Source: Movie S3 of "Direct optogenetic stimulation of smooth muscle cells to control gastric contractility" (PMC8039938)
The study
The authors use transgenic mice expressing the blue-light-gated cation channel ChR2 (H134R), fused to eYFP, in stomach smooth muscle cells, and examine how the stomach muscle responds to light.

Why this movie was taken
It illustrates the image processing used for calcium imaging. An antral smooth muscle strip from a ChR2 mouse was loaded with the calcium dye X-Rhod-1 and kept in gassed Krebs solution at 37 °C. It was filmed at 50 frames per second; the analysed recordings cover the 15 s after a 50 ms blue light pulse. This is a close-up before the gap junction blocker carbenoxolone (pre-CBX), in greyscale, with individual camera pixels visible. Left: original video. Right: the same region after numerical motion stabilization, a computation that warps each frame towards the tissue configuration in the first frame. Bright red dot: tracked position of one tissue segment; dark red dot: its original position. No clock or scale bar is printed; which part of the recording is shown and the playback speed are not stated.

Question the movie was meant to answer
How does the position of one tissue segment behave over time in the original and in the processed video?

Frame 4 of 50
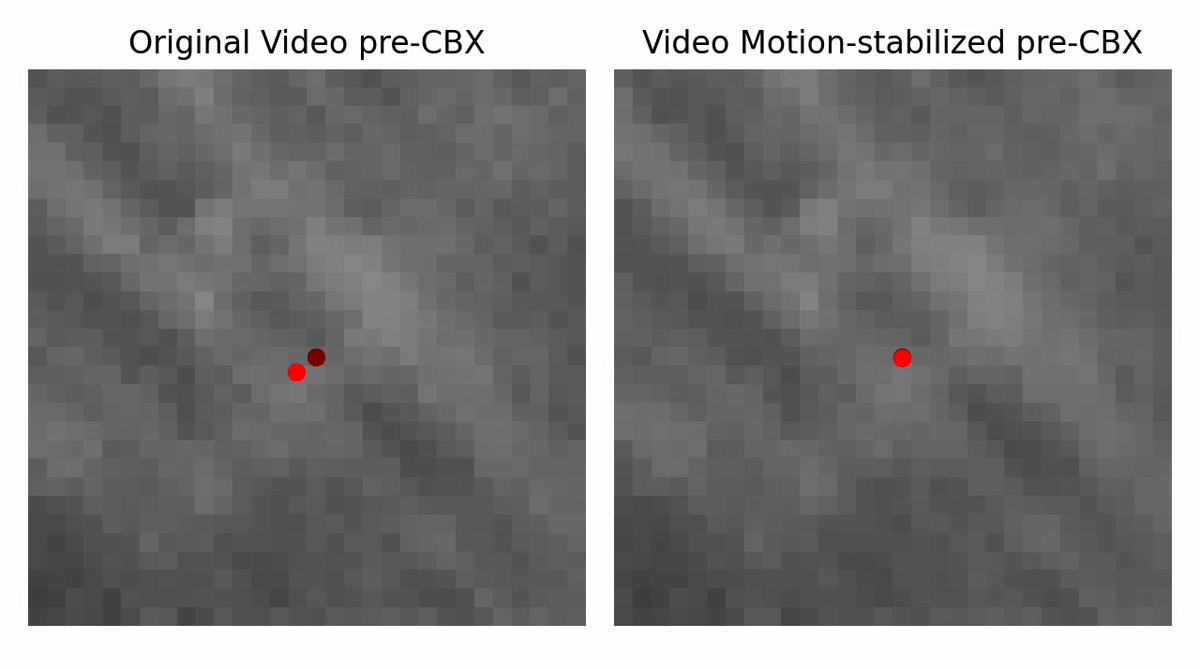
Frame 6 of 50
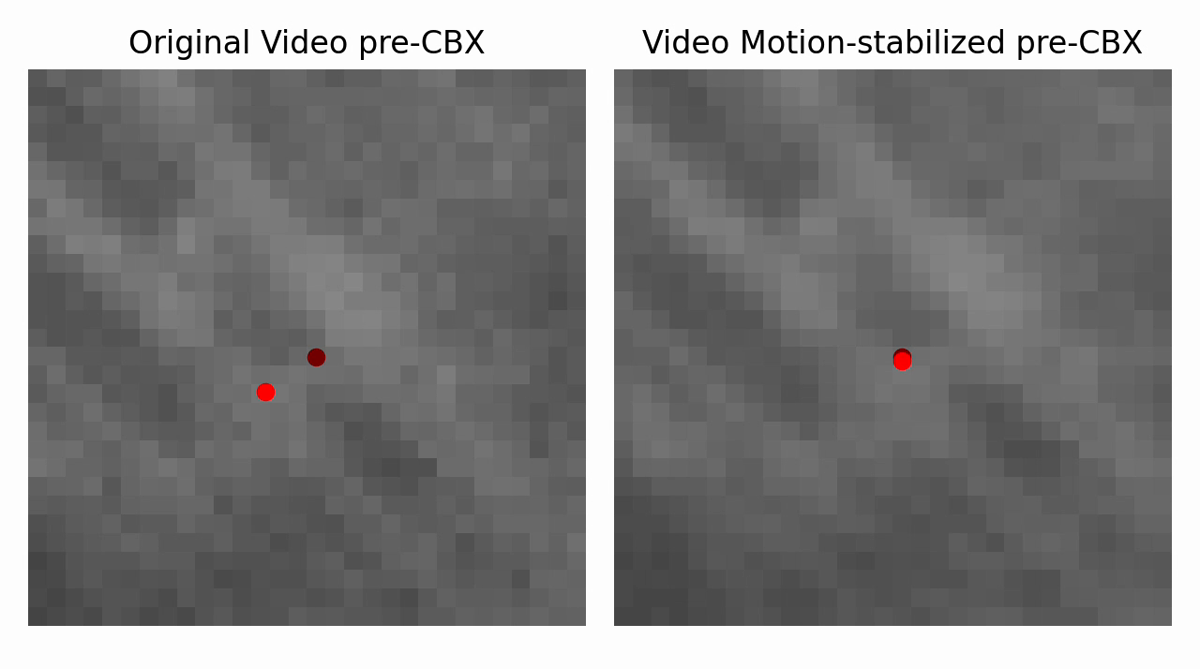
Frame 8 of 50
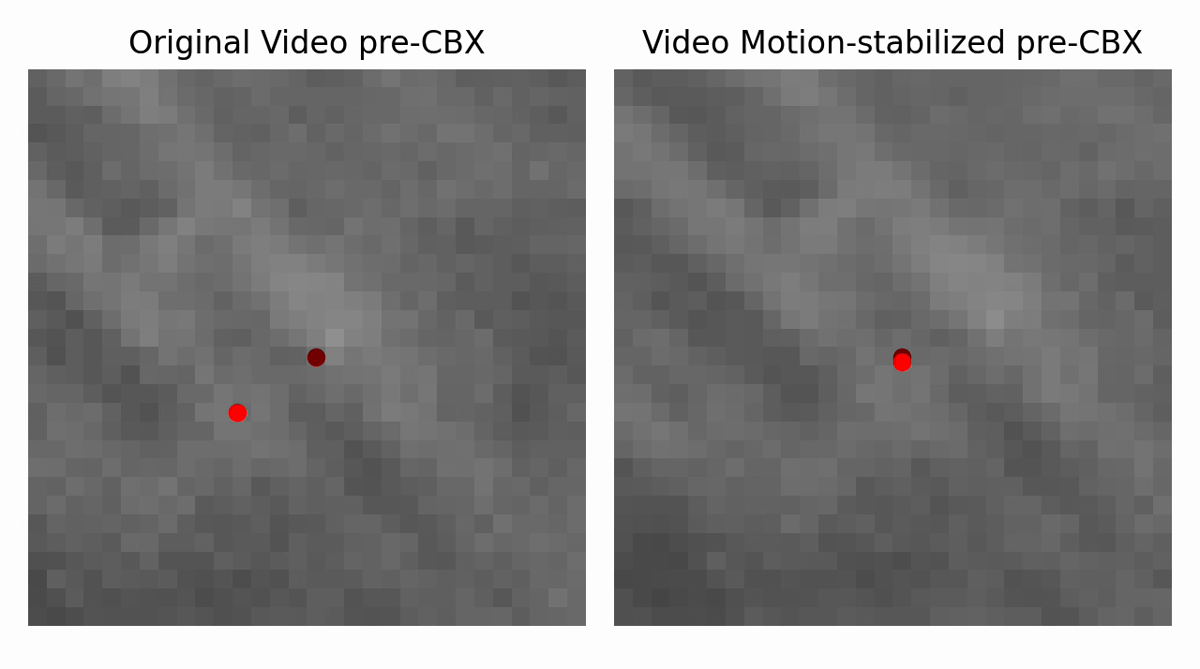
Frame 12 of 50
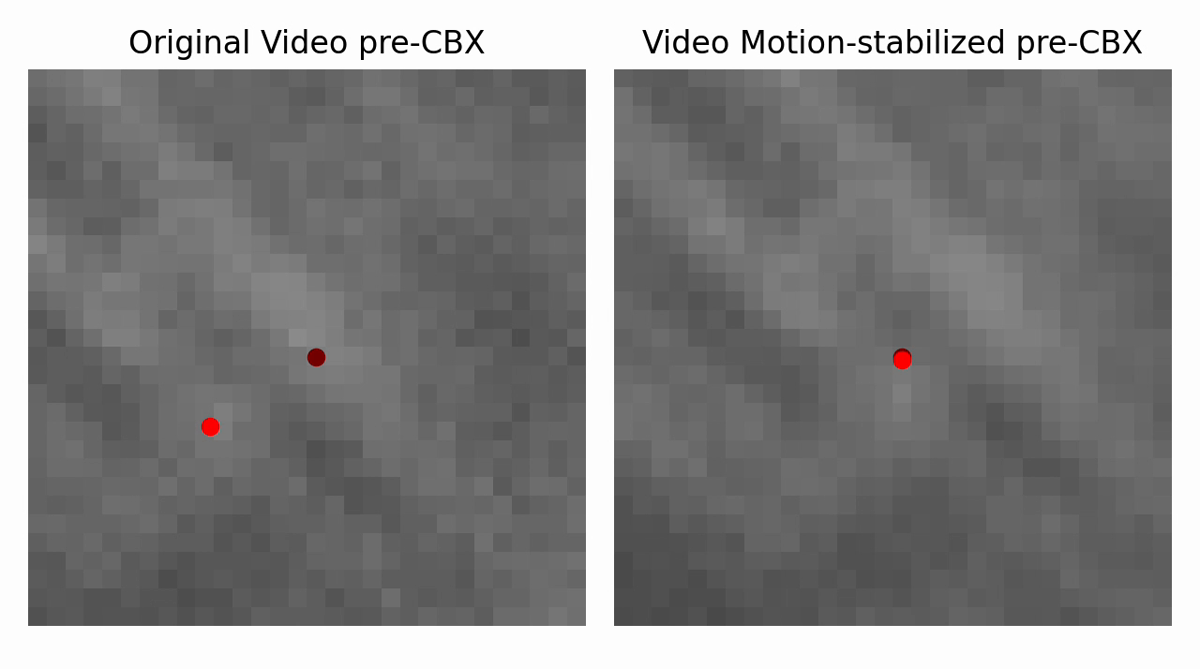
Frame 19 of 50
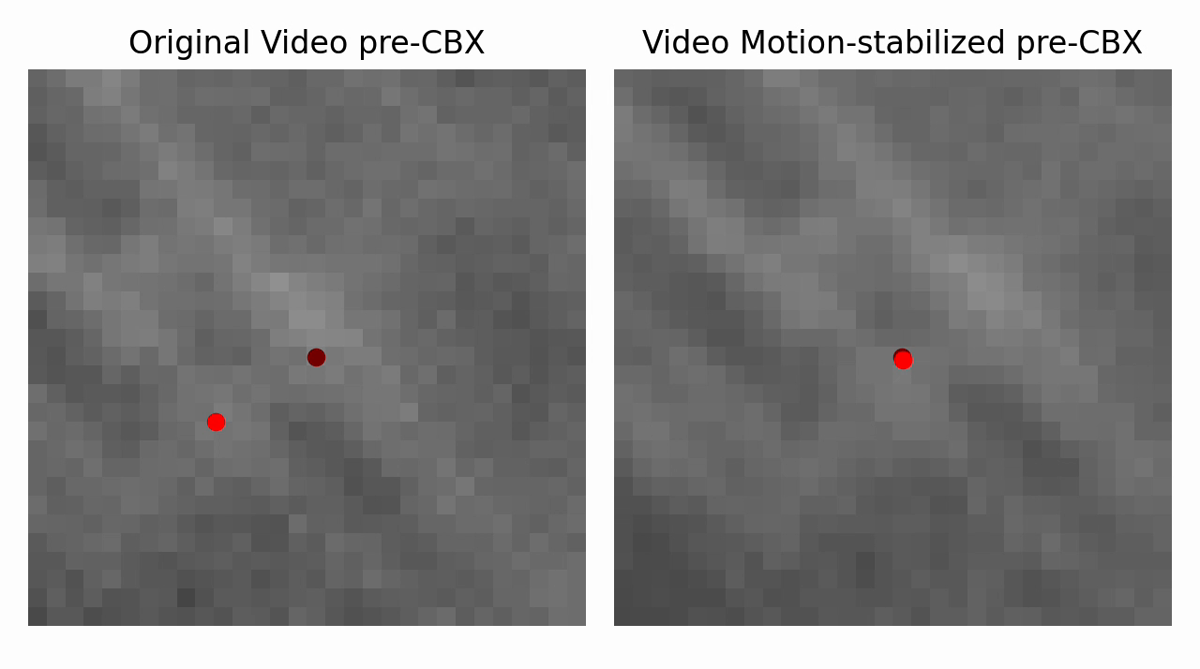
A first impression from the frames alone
A punctate bright spot fades as the muscle contracts and returns as it relaxes, opposite to the surrounding X-Rhod-1 rise. The spot is among the brightest small features in frames 1-3. It weakens by about frame 6, is hard to find at peak displacement (about frames 10-24), and returns from about frame 33, clear by frames 37-47. It fades in the raw view as well as the stabilized one, so warp smoothing alone does not explain it. The notes describe only brightening tissue. The simplest inference is that contraction lifts or thickens the wall and blurs a small structure out of focus, which would be internal evidence for the focus confound the notes leave open. A more speculative reading is a separate cell, such as an interstitial cell of Cajal or other non-muscle cell, whose calcium falls or whose signal is outshone while muscle calcium rises. A one- or two-pixel feature cannot identify a cell type.

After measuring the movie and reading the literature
Bright specks blur as stomach muscle contracts
In one contracting strip of mouse stomach muscle, some small bright specks dim and come back while the tissue around them brightens, most likely because contraction shifts the tissue slightly out of focus, although this was not tested by refocusing.

First, what could not be tested: there is no focal series, calcium-insensitive dye, contraction-blocked tissue or post-CBX movie, and every usable movie shows one contraction of one strip. Axial movement is therefore an inference.

What is seen. A speck one or two camera pixels wide fades as the strip contracts and returns as it relaxes. In the raw video its contrast falls from 11.7 grey levels (frames 1-3) to 4.4 (10-24) and recovers to 10.6 (37-47), and the stabilized view agrees. The fade follows displacement (r = -0.91), not sampling phase (r = -0.06). Its brightest core pixels fall in absolute terms while surrounding tissue rises, although a slightly larger raw aperture still rises. Letting the measuring position float weakens the fall to 13.4 to 10.6.

Why defocus is likeliest. If the tissue moves along the optical axis, all fine detail should soften, the finest most. Raw texture away from the speck falls at the plateau to 0.49 of rest in the finest band and 0.69 in the coarsest, then recovers. A blur fitted without the speck predicts a contrast of 5.6-6.3, against 4.4±2.0 observed.

Movie S2 gives more specks. With selection and measurement in different frames, 6 of 11 compact specks fall to 0.55-0.77 at the core (null 0.95-1.02). All six gain a faint skirt and keep a larger share of their light within four display pixels than at the core. Across all 11, fading goes with loss of texture in the tissue beside each speck (r = 0.68, p = 0.02). In Movie S4, 13 patches invert and none goes the other way.

What speaks against it. Five of 11 do not fade strongly; one gains, and one stays although its surroundings soften. Light is not fully conserved: the mean is 0.94 stabilized and 0.88 raw, and one speck keeps only 0.73 (0.55 raw). The raw average over all 21 bright points shows no skirt. So defocus must be uneven, and some light may be lost to scattering, tracking error or, less likely, a real calcium fall. I put defocus at about 72% and a distinct cell at 6%. What the specks are is unknown.

The paper does not discuss this where read, but Fig. S1C and D show dark dots and edged specks. Focus-driven dimming of small objects is known in brain imaging, and 2D tracking is known to miss out-of-plane motion. What remains is an example: in this strip, in-plane stabilization left some specks with inverted signals. It is an artefact of modest interest; its effect on strip averages was not measured.

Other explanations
Constant-brightness non-calcium object with rising surround and no blur (about 8% as sole cause): lowers contrast but does not predict falling core pixels, the skirt in 6 of 6 strong faders, or loss of fine texture. As the object's identity, together with defocus, it stays open.
True calcium fall in a separate cell, e.g. an ICC (about 6%): for it, light is not fully conserved, and 1-2 of 11 specks lose up to about 45% in the raw view. Against it, the skirts and the link to neighbouring texture. No cell marker exists; untested.
Mis-tracking or local deformation that merges the S3 spot with the bridge (about 8%): position search weakens the fall; against it, the stabilized view and S2 agree.
Warp smoothing or sub-pixel sampling (about 3%): the S3 fade is in the raw view; r = -0.06 with phase; phase-shifted rest images keep 10.9-12.5.
Occlusion or scattering by moving tissue (about 3%): not tested separately; could explain lost light.
Motion blur is rejected (minimum at the nearly still plateau) and bleaching is rejected (recovery).

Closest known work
Nearest: PMC7318612 (opened at passages): axial motion makes small synaptic boutons brighter or dimmer, with false positive or negative correlations. Same mechanism; differs in two-photon imaging of brain.
PMC10952556 (opened at passages): 2D tracking cannot account for larger out-of-plane motion in contracting hearts.
PMC4280886 (opened at passages): motion-corrected calcium imaging of contracting myometrium; out-of-focus tissue corrected less well, widefield contrast compromised by out-of-focus areas. Closest tissue.
PMC6224482 (opened at passages): same tracking approach; residual motion and illumination artefacts.
PMC7264405 (keyword search only, no match).
Left as new: only the example, specks with inverted signal after stabilization in one gastric strip.

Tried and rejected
Gaussian fits of the S3 spot: unstable.
Spot-only blur fits: inconsistent gains between views.
All 21 bright points in S2, fibre pieces included: contrast falls in 15 of 21 in both views, but the core falls absolutely in only 11 of 21, median contrast ratio 0.92 stabilized and 0.90 raw; raw light falls about 10% even at wide radius and the raw average shows no skirt (radius 3-5 -0.22 and -0.09).
The first selection, '8 of 11 fade', used the same frames for choosing and measuring and included two weak cases (0.89, 0.91); replaced by held-out frames.
Hysteresis of calcium against displacement: cannot separate them.
S5: failed. S1: not opened (fixed cleared tissue).

